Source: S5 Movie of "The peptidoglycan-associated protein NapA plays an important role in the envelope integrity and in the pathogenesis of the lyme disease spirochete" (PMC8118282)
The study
The authors ask whether NapA associates with peptidoglycan (PG) of the Lyme disease spirochete, what it does in the cell envelope, and whether it alters host immune cell responses to PG.

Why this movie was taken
It belongs to a set comparing PG preparations, known attractants and media in a microfluidic chemotaxis chip. Human HL-60 cells differentiated to a neutrophil-like state (nuclei stained with Hoechst, blue) are loaded in the central vertical chamber. Ladder-like channels 10 µm wide lead to a media reservoir (left, labelled) and a PG reservoir (right, 125 µg/mL). Bait identity is unsure: the caption says PG from wild-type 5A11, but the frame label reads "5A11/napA - T", apparently napA-mutant PG without protease ("trypsin") treatment. Transmitted light and fluorescence are merged; images every 2 min for 5 h at 37°C. The scale bar is unlabelled here; it is 500 µm in the paper's matching figure.

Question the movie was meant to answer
Do the cells leave the central chamber, and do they move toward the PG, toward the media, both or neither?

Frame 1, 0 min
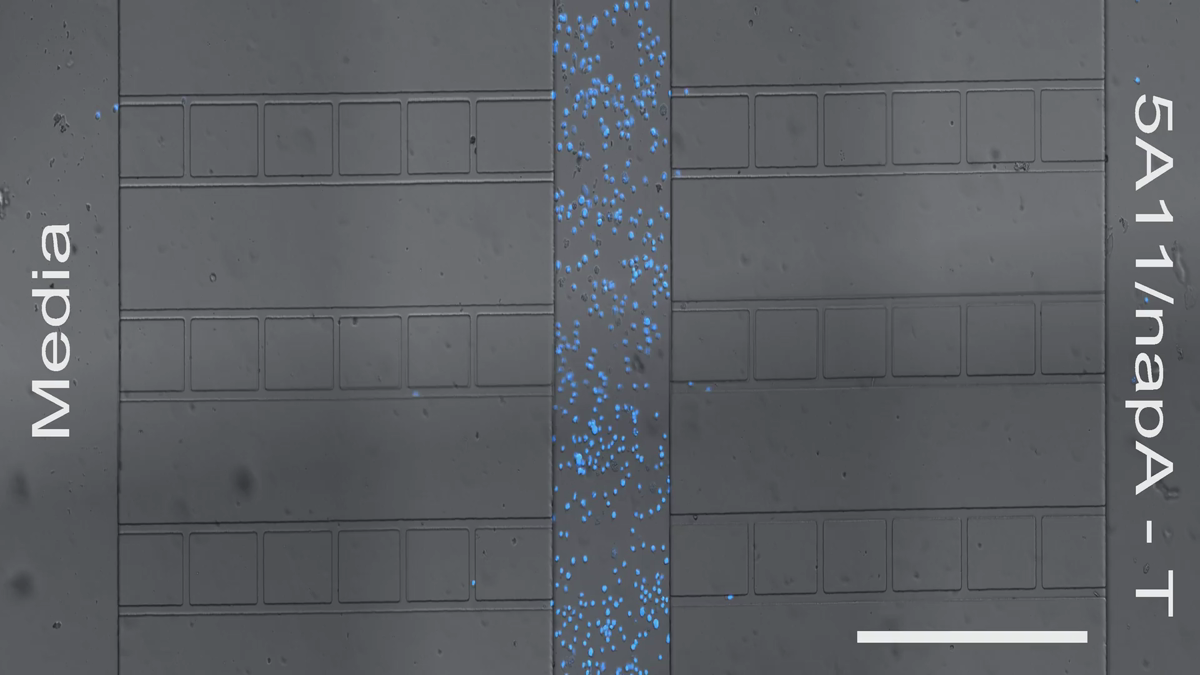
The actors are HL-60 cells differentiated into a neutrophil-like state, a stand-in for the neutrophils that meet *Borrelia* PG in infected tissue. From other work, such cells read attractants such as formyl peptides, IL-8 and LTB4 through Gi-coupled receptors; signalling then polarizes them, with actin polymerization driving the front and myosin II retracting the rear. PG itself is classically sensed by innate receptors such as intracellular NOD2, so any pull could come from PG fragments, from attached protein such as NapA, or indirectly from attractants the cells release. The bait's uncertain identity matters here: wild-type PG would carry NapA, whereas napA-mutant PG would test attraction without it.

PG diffusing from its reservoir should form a gradient along the channels, with media as the opposing control. Directed migration would favour the PG side, while chemokinesis, a general rise in motility, would send cells both ways.

At the start, nearly all the cells are still in the central chamber, several hundred Hoechst-stained nuclei spread across its width with no clear bias toward either side. A handful already sit in channels on both sides, and a few lie at the reservoirs, probably carried there during loading. They are the baseline to subtract; one frame cannot show motility.

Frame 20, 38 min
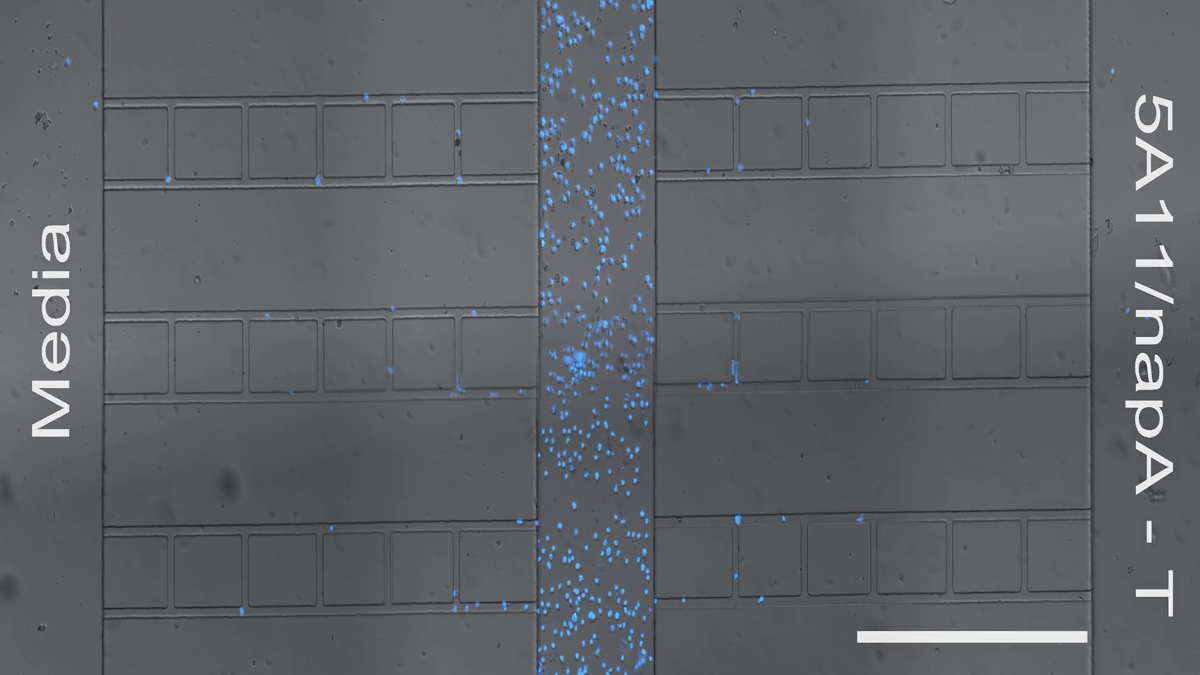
A minority of the cells are now crawling out of the chamber into the ladders on both sides, which looks more like general motility than a pull toward PG. The first had entered by 6–12 min, and by 38 min roughly 20 nuclei occupy the channels on each side, slightly more on the media side. The leading media-side cell is about 800 µm out, against some 450 µm toward PG, and that ladder was empty at 0 min, so it averaged at least 20 µm/min, plausible for neutrophil-like cells. Movement in opposite directions, with turns into cross-rungs, argues against simple flow.

Such early exits may precede a stable gradient: small PG fragments would probably need tens of minutes to diffuse this far, and large ones longer. Serum or handling could drive the basal motility.

Most cells remain in the chamber. A small clump there has become more compact, perhaps through adhesion or local attractant release, though its shift along the chamber could be passive.

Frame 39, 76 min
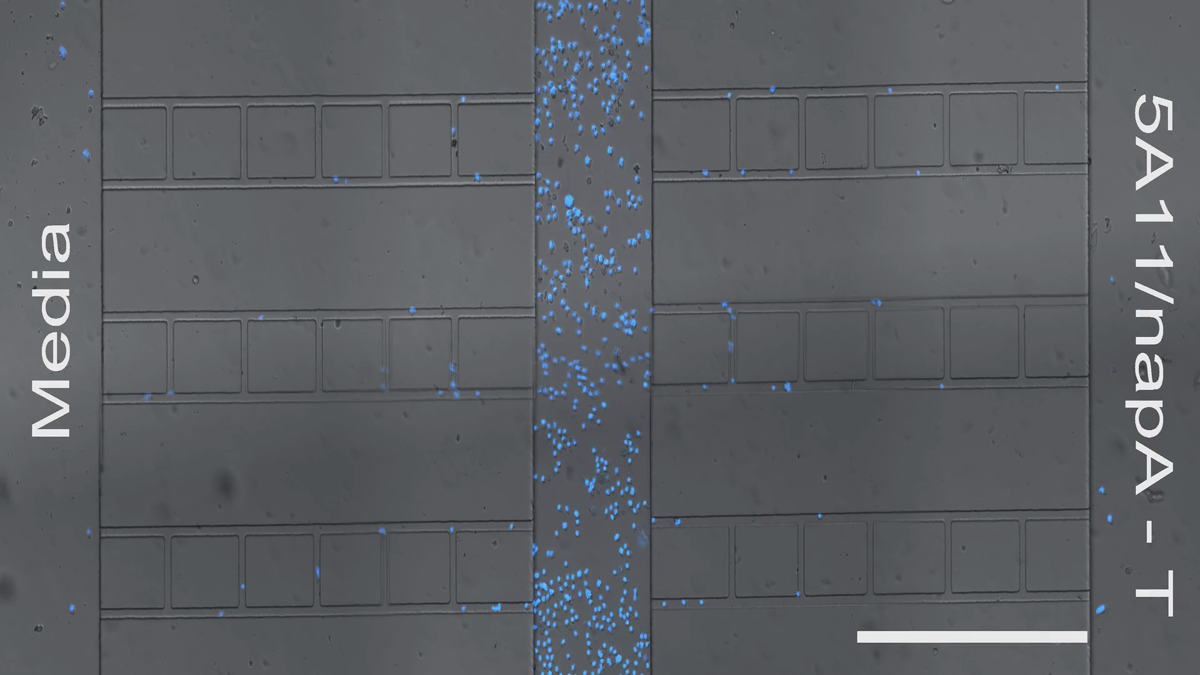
The cells keep dispersing in both directions, still without a clear preference for PG, and some now cross whole ladders. The earlier media-side leader reached that reservoir's mouth by 44 min and was apparently inside by 50 min. A cell on the PG side covered its last 400 µm at nearly 30 µm/min, reaching the reservoir edge at about 64 min. That PG-side speed shows these cells crawl well, so weak bias is not simply poor motility.

Channel occupancy remains low and balanced, at roughly 20–25 nuclei per side, because exits into the reservoirs and probably some returns offset new entries. A few nuclei have been added to each reservoir. Small PG fragments have probably spread along the channels by now, whereas large sacculus pieces may barely have moved, so weak attraction is not excluded.

Most cells stay in the chamber. The clump drifted along it until about 56 min, then stalled as one compact body without growing, which weakens the idea of attractant-driven recruitment.

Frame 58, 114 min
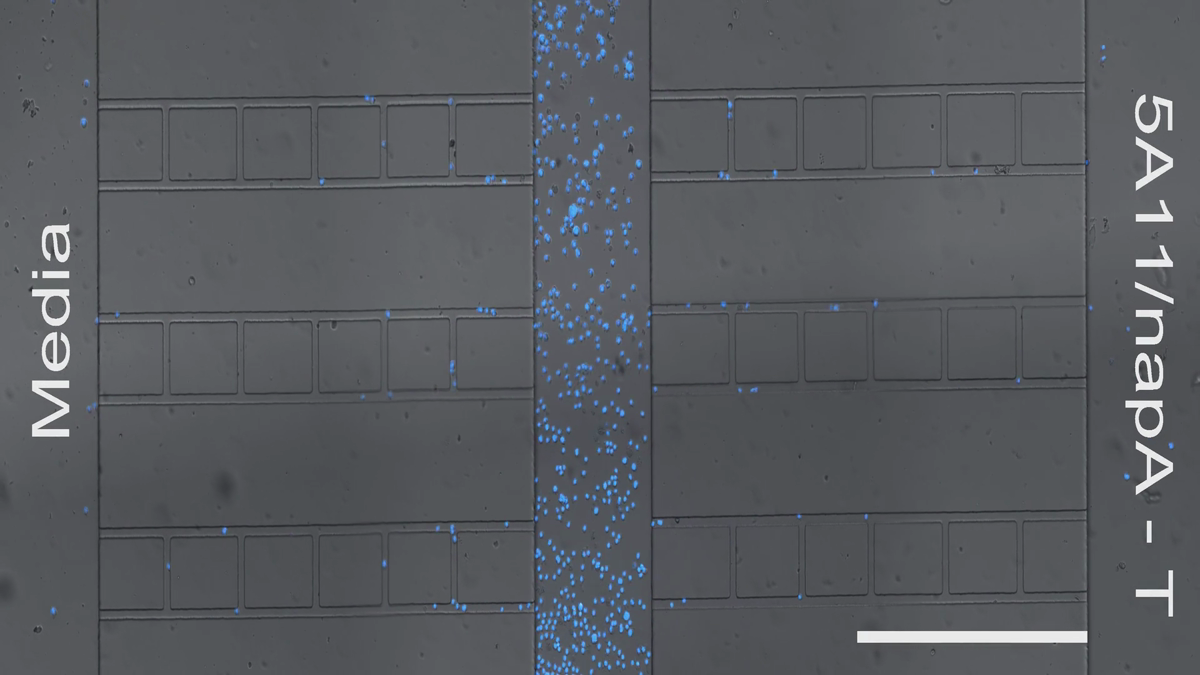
The cells' crawling is slowing, and the longer exposure has not produced a turn toward PG. In the channels, nuclei moving faster than 5 µm/min fall from about 70% in the previous interval to under half. Occupancy is now roughly 32 nuclei on the media side against 23 on the PG side. That small media excess is within counting and turnover noise, but it is the opposite of what an effective PG attractant should give. The cells that still run cross both ways: one reaches the PG reservoir edge near 96 min and two more around 104 min, while others reach the media mouth near 84 and 112 min.

Many cells stay in the inner channel segments, and nuclei repeatedly occupy the same media-side cross-rungs. Some pause, reverse or replace one another, as expected when polarity lacks a steady external cue, while others have already settled.

Several hundred cells remain in the chamber. In its upper part they now lie mostly nearer the media-side wall, which weak flow or adhesion could produce as readily as avoidance of PG. A loose group near the PG-side wall tightens and loosens, so swarming is not evident. The older clump now looks looser, with a few added neighbours.

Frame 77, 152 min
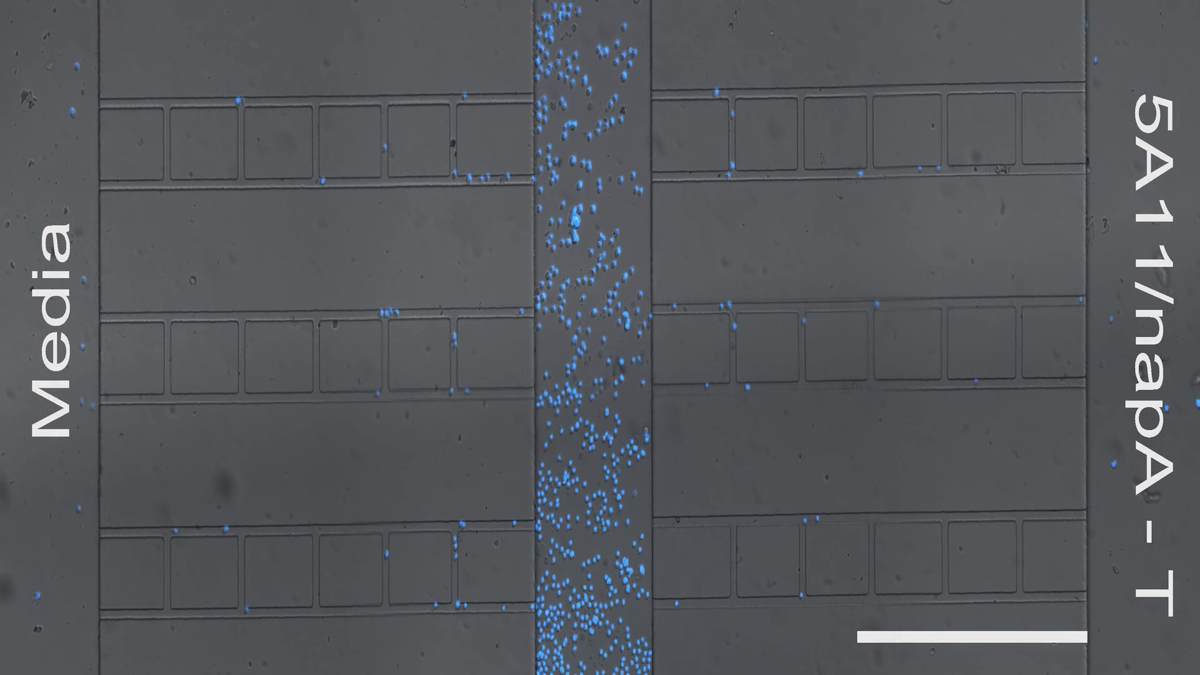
The cells' crawling largely fails during this interval, and no turn toward PG comes before it does. In the channels, nuclei moving faster than 5 µm/min drop from nearly half in the previous interval to about one in seven. Roughly 31 nuclei occupy the media side and 21 the PG side, so the small media excess persists, still too modest to count as attraction to media.

The last long runs do not share a direction. One media-side cell advanced about 300 µm in some 16 minutes and stopped by 130 min; three others moved out in single file for about 200 µm and halted together at a junction. A PG-side cell instead went back about 180 µm toward the chamber. Several media-side nuclei in outer channels and cross-rungs stay nearly in place throughout. Polarity is probably collapsing, though adhesion, confinement or declining health could also halt cells.

A slower movement now appears. Several PG-side long-channel nuclei slide toward the chamber by about 25–90 µm, and one appears at the PG mouth near 136 min and moves inward. Many chamber cells also shift together along the chamber by about 100 µm or more while the clump stays put. Weak fluid flow is probably carrying loosely attached cells, so these movements are not evidence of chemotaxis. Short chains appear in the chamber, but neither they nor the clump grows into a swarm.

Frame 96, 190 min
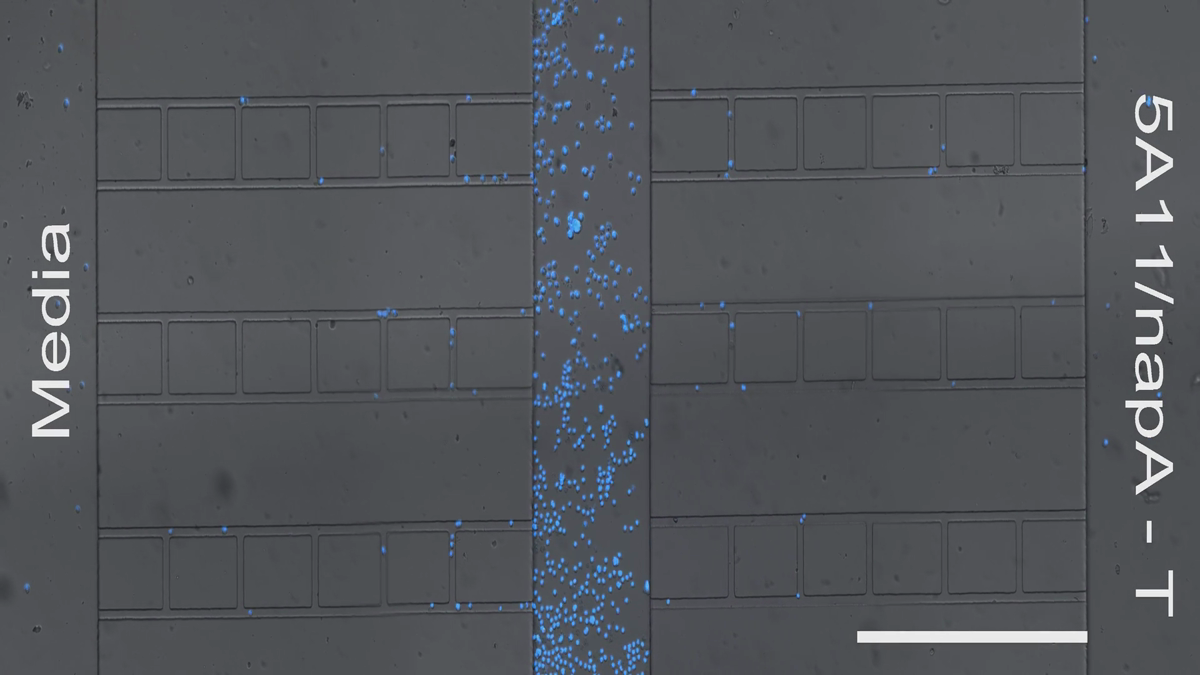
The cells' net dispersal has stalled: the channels hold about 32 nuclei on the media side and 21 on the PG side, essentially the counts of 38 minutes ago. Fast crawling has almost disappeared, with only about 1% of channel steps above 5 µm/min. Most media-side cells, including the rows in the cross-rungs, sit within about a cell length of where they were.

The PG side is not still. Several long-channel nuclei slid toward the chamber by about 20–60 µm, at roughly 0.5–1.5 µm/min, and one near the chamber returned to it by about 182 min, while neighbours at junctions and in rungs held position. This shared creep is probably passive. Against it, one PG-side cell advanced roughly 150 µm outward and another turned into a nearby rung, so a few cells can still crawl, without a common direction.

Within the chamber, the earlier streaming along its length has nearly stopped. A loose group near the PG-side wall persists and a chain forms nearer the media side, perhaps through adhesion. The older clump now looks rounder and slightly larger, without broad recruitment. Confined cells may therefore have lost polarity or stuck, but fading viability or desensitized receptors could look the same.

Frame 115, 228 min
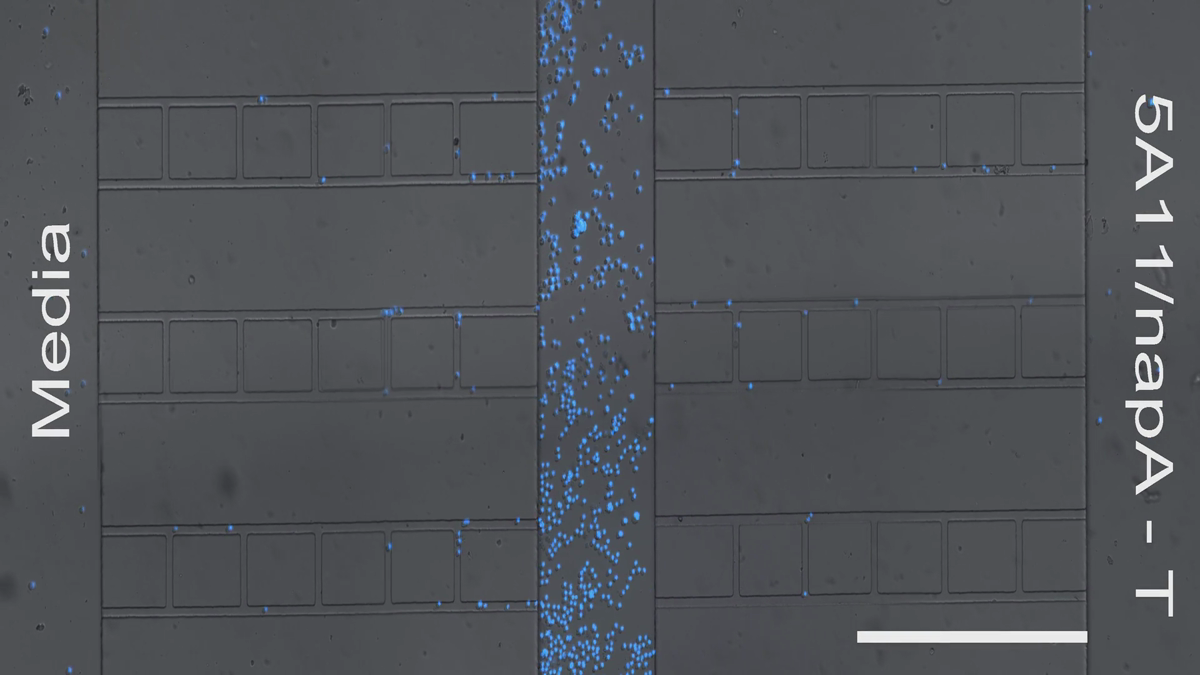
The cells' outward dispersal has ended, and the slow slide back toward the chamber continues, the opposite of what a maturing PG gradient should produce. On the PG side, several nuclei in the long channels moved inward by about 25–75 µm, including one that slid in from the reservoir mouth, and one near the chamber returned to it by about 208 min. About five nuclei in two media-side channels also moved inward, by roughly 25–50 µm. At 1–2 µm/min or less, far below the earlier 20–30, this convergence from both sides is probably passive, perhaps slow fluid flow carrying poorly attached cells, though weak return crawling is possible.

Cells in the cross-rungs barely moved, which fits flow along the long channels. One PG-side cell still advanced about 115 µm outward, so motility is probably not entirely lost.

Occupancy remains about 31 nuclei on the media side and 21 toward PG. Chamber cells hardly change place and still lie mainly toward the media-side wall. The group near the PG-side wall looks somewhat fuller, but nothing resembles a swarm, and the older clump recruits no obvious newcomers.

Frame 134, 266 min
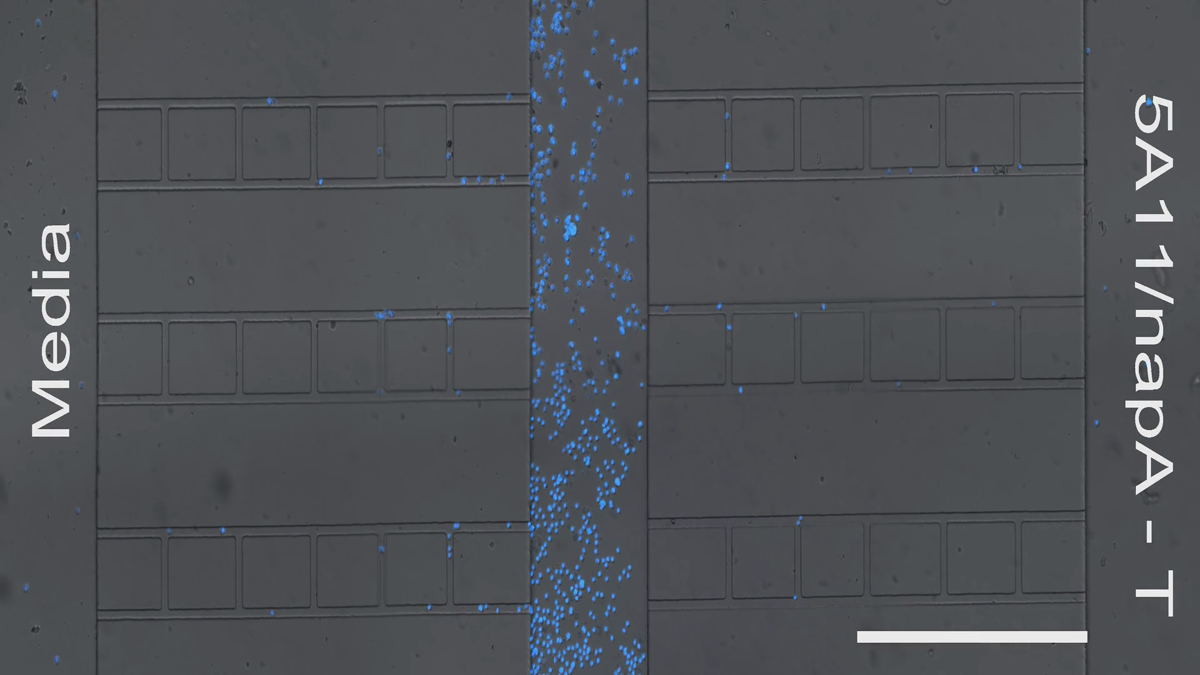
The cells in the PG-side long channels keep sliding back toward the chamber, strengthening the case for passive transport. Seven or so nuclei, mostly in two ladders, moved inward together by about 45–80 µm, still 1–2 µm/min, and two near the chamber slipped back into it, by about 240 and 248 min. Nuclei in or beside cross-rungs stayed put. Such shared, slow motion suggests weak flow toward the chamber. If fluid moves about as slowly as the cells, it could neither deliver nor erase a gradient of small PG fragments, which would diffuse faster, but it could matter for large sacculus pieces.

The media side is less coherent: a few nuclei drifted inward by about 15–45 µm while most held position. One rung cell moved roughly 55 µm along its rung, mostly between 240 and 248 min, while its rung neighbours stayed. It was probably crawling, so a little motility survives even among settled cells.

Occupancy is about 30 on the media side and 18 toward PG. The gap is much the same as before, with both sides losing a cell or more, so it does not show growing attraction to media. The chamber clump recruits no obvious newcomers.

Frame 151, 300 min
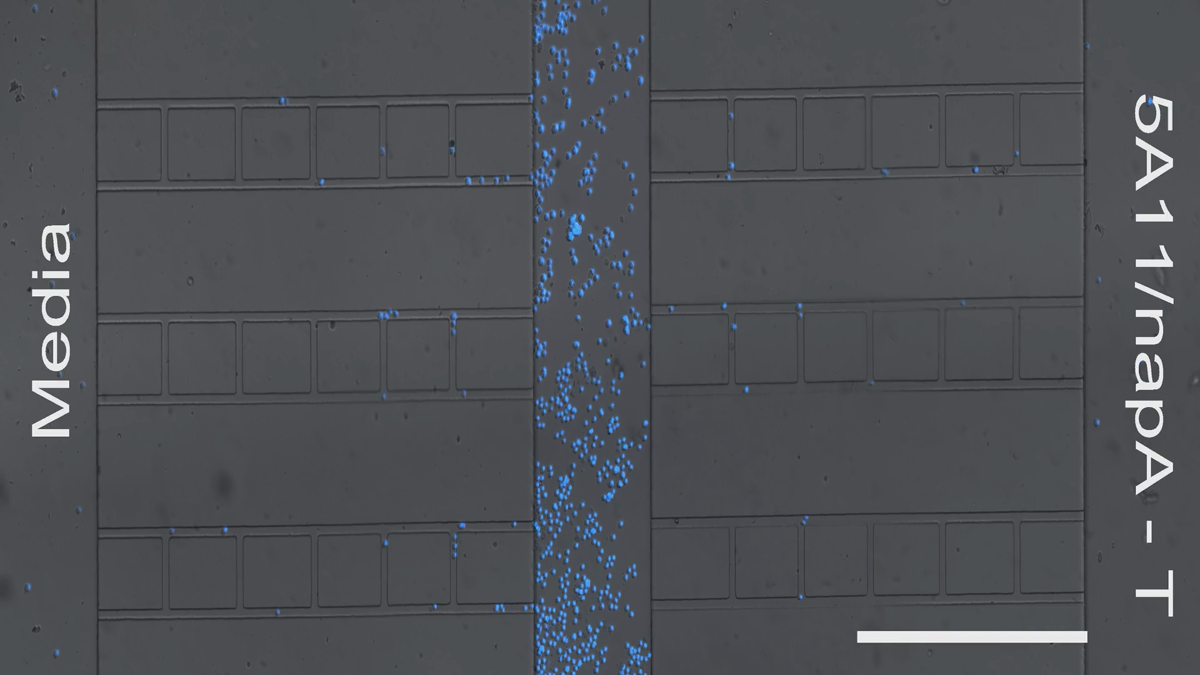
The cells finish the experiment with no turn toward PG, and inward return remains the main motion. In the PG-side middle ladder, three outer nuclei slid another 55–70 µm toward the chamber, still about 2 µm/min; one reached a junction beside a stationary cell. An innermost nucleus in the same channel stayed put, so flow, if responsible, probably moves only weakly attached cells. On the media side, a few nuclei drifted inward by about 20–30 µm, and one near the chamber probably re-entered it. A media-side rung cell moved about 40 µm toward neighbours at a junction, so some motility may persist.

Roughly 28–30 nuclei end in media channels and 17 in PG channels, while several hundred never left. The movie therefore shows early dispersal both ways without PG preference. In the companion chips, fMLP and LTB4 drew 60–80 nuclei into the bait-side channels against about 5 toward media by 76 min, so these cells can show strong bias. PG whose frame is labelled 5A11 gathered 34–39 nuclei in the visible bait reservoir from 152 min on, against 0–4 in the media one; here the visible PG reservoir holds only about four at the end. If this movie's own label is right, that contrast fits weak attraction without NapA, but one chip per condition cannot prove it.

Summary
Neutrophil-like HL-60 cells crawl by cycles of actin-driven protrusion and rear contraction, and an effective attractant gradient should give that crawling a direction. Here a minority left the chamber early. The first entered the channels by 6–12 min, and by 38 min about 20–25 nuclei occupied each side. The fastest covered 20–30 µm/min, close to the peak reported for such cells in microchannels (PMC7804120), and by about 120 min some six or seven had crossed whole ladders in each direction. Crawling then failed: channel nuclei moving faster than 5 µm/min fell from about 70% at 38–76 min to under half by 114, one in seven by 152 and about 1% by 190 min. Occupancy stalled at about 31 nuclei toward media and 21 toward PG. From about 115–150 min, long-channel cells, mainly on the PG side, slid back toward the chamber at roughly 1–2 µm/min, probably carried passively. At 300 min about 28–30 nuclei remained in media channels and 17 in PG channels, while several hundred cells had stayed in the chamber. The likeliest reading is early, undirected motility that faded.

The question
A minority of cells left the chamber, and they moved toward both reservoirs without preferring PG. Comparing 0 with 76 min shows the two-way dispersal; 152, 228 and 300 min show that longer exposure produced no PG bias. The modest media excess appeared between 76 and 114 min and hardly grew, so it is not evidence of attraction to media or repulsion by PG. The companion chips give scale: by 76 min fMLP drew about 80 nuclei and LTB4 about 60 into the bait-side channels, against about 5 toward media, while media on both sides gave about 9 each. So this movie shows more exit than the media-only chip, though from a fuller chamber, but none of the bias. Bait identity remains uncertain. The companion captioned napA-mutant PG is labelled 5A11, the reverse of the mismatch here, so the files or captions may have been exchanged. That 5A11-labelled chip had even channels but gathered nearly 40 nuclei in the visible PG reservoir by 152 min, against about five here. This fits the labels and NapA's role as a neutrophil attractant (PMC12818604), but using the cells' behaviour to identify the bait is partly circular. The gradient is not shown, and reservoir arrivals may leave view.

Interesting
1. Cells settle in cross-rungs and near junctions, with several groups in nearly the same places from 152 to 300 min. Branch points may disrupt polarity, or cells may stick there. The persistence is clear; the cause is uncertain. Imaging F-actin and a viability dye, in straight and branched channels, would help separate these.

2. From about 115–150 min, as crawling fails, PG-side long-channel cells slide inward together while rung cells mostly stay put, and some nuclei even re-enter from the PG mouth. Many chamber cells stream along the chamber together until about 155 min. Weak flow moving poorly attached cells is likely; slow return crawling remains possible. Tracer beads would measure flow, and a fluorescent small solute would show whether the gradient survived it.

3. In the upper chamber, cells shift toward the media-side wall between about 38 and 152 min and stay there: the third nearest that wall goes from 35% of cells to about 55%. Flow, local adhesion or weak avoidance of PG could explain this, but cells in the media-only chip also gather at one wall, so PG is not needed. My confidence in any biological cause is low. Swapping the reservoirs and tracking cells alongside beads would test it.

